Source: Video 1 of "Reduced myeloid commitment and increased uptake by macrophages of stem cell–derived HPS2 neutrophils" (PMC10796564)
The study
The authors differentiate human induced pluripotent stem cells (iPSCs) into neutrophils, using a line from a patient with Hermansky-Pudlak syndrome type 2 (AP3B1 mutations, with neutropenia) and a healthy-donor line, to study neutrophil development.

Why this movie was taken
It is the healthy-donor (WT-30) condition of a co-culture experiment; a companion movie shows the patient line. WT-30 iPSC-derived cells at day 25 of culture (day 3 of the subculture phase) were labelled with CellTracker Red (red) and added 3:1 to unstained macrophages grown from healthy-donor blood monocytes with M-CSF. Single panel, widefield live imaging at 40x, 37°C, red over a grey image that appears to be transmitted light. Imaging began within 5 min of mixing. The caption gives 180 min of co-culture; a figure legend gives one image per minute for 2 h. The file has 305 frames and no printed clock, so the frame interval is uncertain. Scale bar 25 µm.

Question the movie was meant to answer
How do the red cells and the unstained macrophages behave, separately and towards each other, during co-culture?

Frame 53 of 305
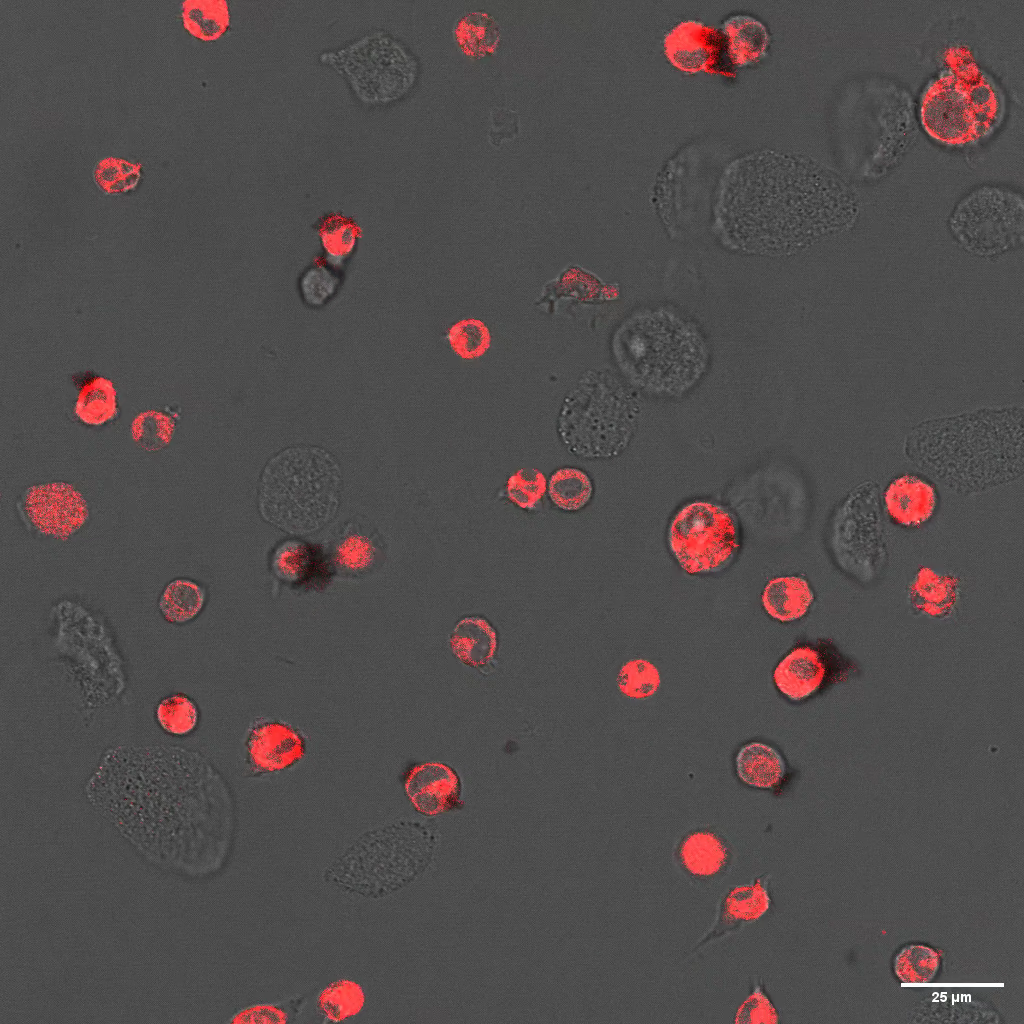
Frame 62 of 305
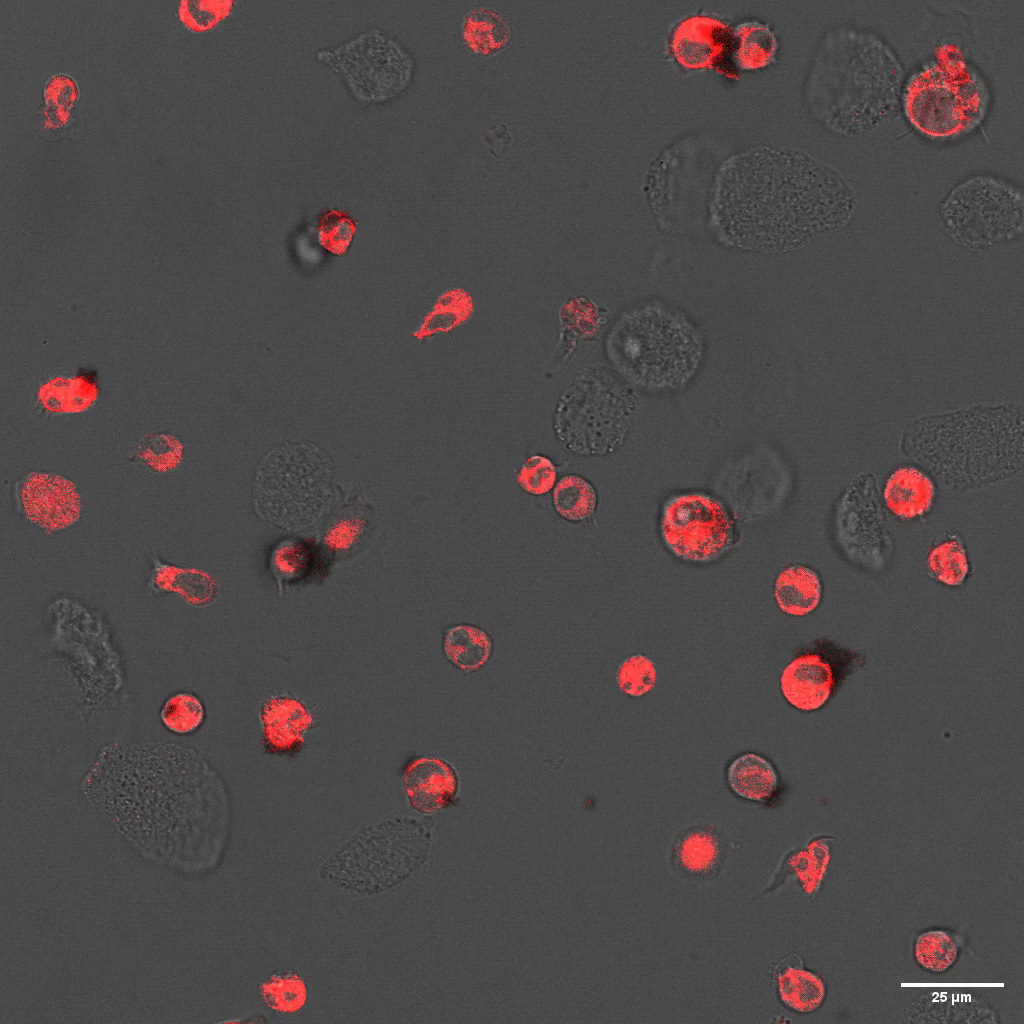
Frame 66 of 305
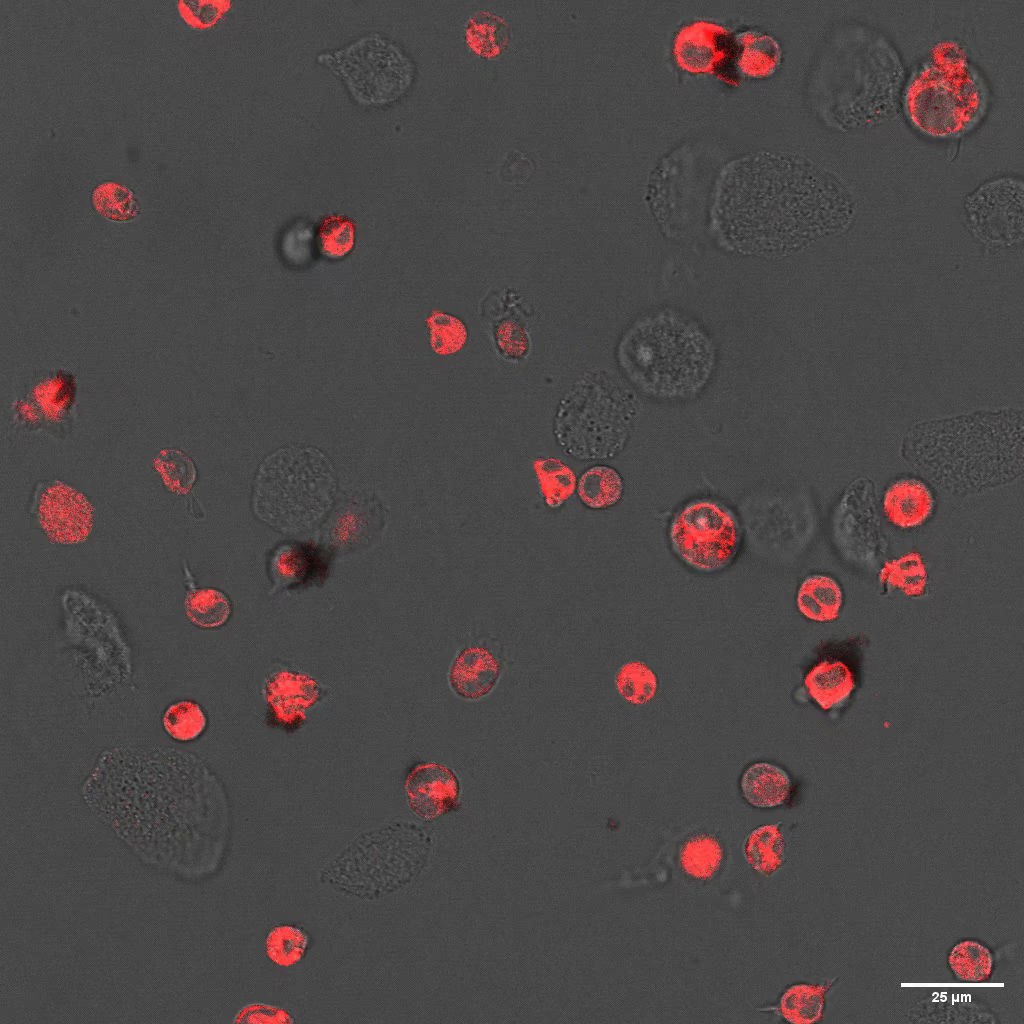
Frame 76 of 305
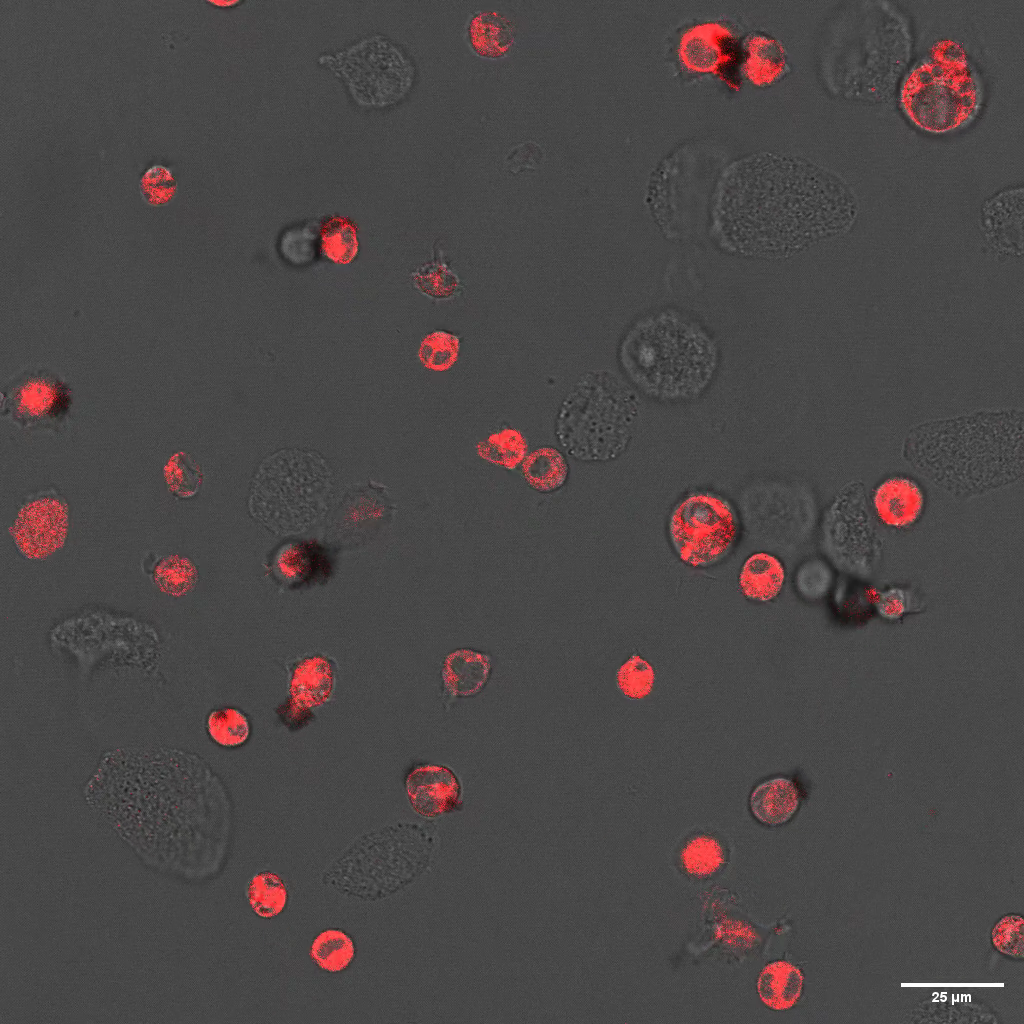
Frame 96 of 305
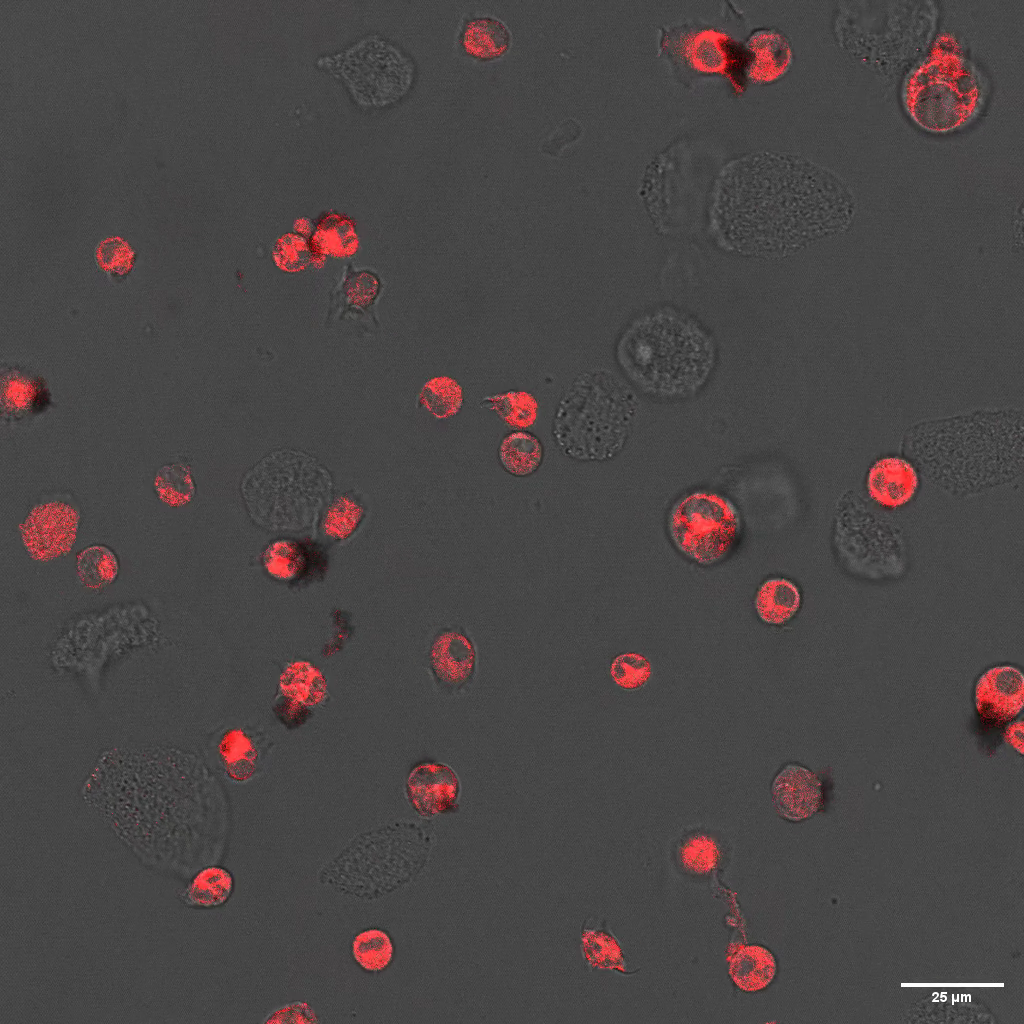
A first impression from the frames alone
Macrophage hovers out of focus beside a large cell for about 190 frames, then spreads as that cell breaks up. Seen: the macrophage is flat and reasonably sharp early (frames 8-44), blurs by frame 53, and stays a pale, defocused shape against the large labelled cell through frame 244. After the large cell breaks up (frames 246-249), the macrophage is a clearer, widening outline at frame 252 and spread at frame 261. Inference: it may have been climbing on or tethered to a target too large to swallow, and the break-up released it, or the macrophage may have contributed to the damage. It could also have detached for its own reasons and re-adhered by chance.

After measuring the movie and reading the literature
Lifted macrophage re-lands when its neighbour bursts
In one healthy-donor co-culture, one macrophage of 13 followed faded out of focus against a large labelled cell for most of the movie and began to return and spread within about two frames of that cell bursting; whether the cell had been holding it up is untested.

No depth data, membrane label or macrophage-free culture exists for this movie, so attachment and cause cannot be tested. What can be shown is a sequence in one cell.

An unstained macrophage lies against a large, vacuolated, red-labelled cell. It is flat and granular in frames 7-49, blurs from 50, partly recovers several times up to about 80, and then stays out of focus against the large cell until 246. Fine texture falls from about 0.044 to 0.026, while a flat neighbour stays above 0.055. Of 13 macrophages followed in sampled frames it is the only one to fade so deeply for so long.

The large cell was failing beforehand: it lost 76% of its dye, against 43% for the typical labelled object, and gained a pale rim. Its outline changes at frame 246 and it collapses at 247. The macrophage brightens and shifts at 248, widens by 251-253, blurs again briefly, and is flat from about 260. Stationary macrophages show no focus jump. Inspection of every frame from 206 to 247 found no descent before the burst, so the first reader's refuting condition was not met, although simultaneous onset is possible.

The leading reading is that the large cell, or a dark clump at the contact, held the macrophage up and that rupture let it go. This is inference. Several measurements weaken it: the macrophage changed focus with the cell intact in frames 1-7 and 50-80, swung sideways around 126-134 without a burst, and blurred again afterwards. Of two macrophages touching large vacuolated cells, only one was lifted, yet both large cells burst. Spilled contents could equally have prompted a loose macrophage to settle. Nothing shows that the macrophage killed the cell: no red entered it. Contact in both bursts means a contribution cannot be excluded.

None of the three other movies shows the sequence. The patient-line movie has cells moving in and out of focus on clusters without bursting; the two confocal movies are surface renderings that cannot test it.

The source paper reports limited interaction in this line. Its '120 min' panel in Fig. 3C matches about frame 65, which disagrees with both stated imaging rates, so no duration in minutes is claimed. The panel shows the pair, unmarked, long before the burst.

Rounding after loss of grip and later re-spreading is known (PMC10165398), as is leakage and swelling before lysis (PMC5682879). Only their coupling between two neighbours is new, and it rests on one event.

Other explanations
1) Independent detachment and re-adhesion coinciding with the burst. For: early in-and-out movement, swing at 126-134, one event. Against: 0-2 frame timing after a long stay out of focus. About 25%. 2) The rupture disturbed or chemically stimulated a loose macrophage, which then settled and spread; no mechanical hold needed. Same timing; cannot be separated here. About 20%. 3) The macrophage pulled on or attacked the large cell and helped break it. Against: no red signal in it before or after (0.00) and no visible cup; the other large vacuolated cell burst beside a macrophage that stayed flat, so lifting was present in 1 of 2 such bursts, and a bright labelled cell near macrophages blebbed at 272. But 2 of 2 burst large cells were touched by a macrophage, so a contribution from contact is not excluded. About 7%. 4) Focus drift or optical artefact: rejected by the stationary controls. About 3%. The large cell's death looks like swelling and leakage, possibly from light or culture stress; its type is not identified.

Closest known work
Nearest opened paper: PMC10165398 (passages): partial loss of substrate adhesion makes interphase cells round up and detach, and they can re-spread. Same: rounding, detachment and re-spreading. Differs: enzymatic detachment, no neighbour. What is left as new is only the coupling of return to a neighbour's burst, in one event. PMC5682879 (opened, passages): permeabilisation and swelling before lysis in macrophages exposed to a bacterial toxin; similar order to the large cell, different trigger, no attached neighbour. PMC3791455 (opened, passages): macrophages lift bacteria from glass; here the macrophage is the one lifted. PMC10796564 (opened, source): same movie, not mentioned. PMC5307341 (abstract only): harvested macrophages can re-attach. Title and abstract searches found no report of a macrophage held off its substrate by a target and released by its lysis.

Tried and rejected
Automatic segmentation of the large cell merged it with the macrophage; its areas and red sums were discarded. Circle fitting jumped between 22 and 46 px, so swelling is a visual impression of a growing pale rim, not a measurement; because the centre was hand-placed, the dye values are approximate. One radius script gave no output. Macrophage sharpness in 206-249 is contaminated by drifting debris and was replaced by inspection of every frame to 253. The neighbour's sharpness dip at 252-258 coincided with the return, but that cell moved, its region was hand-placed, and stationary cells did not show the same dip. The earlier wording that the macrophage was unchanged through 247 was too firm and is now a lag of 0-2 frames; the '35 s per frame' and 'more than an hour' statements were withdrawn after matching Fig. 3C.

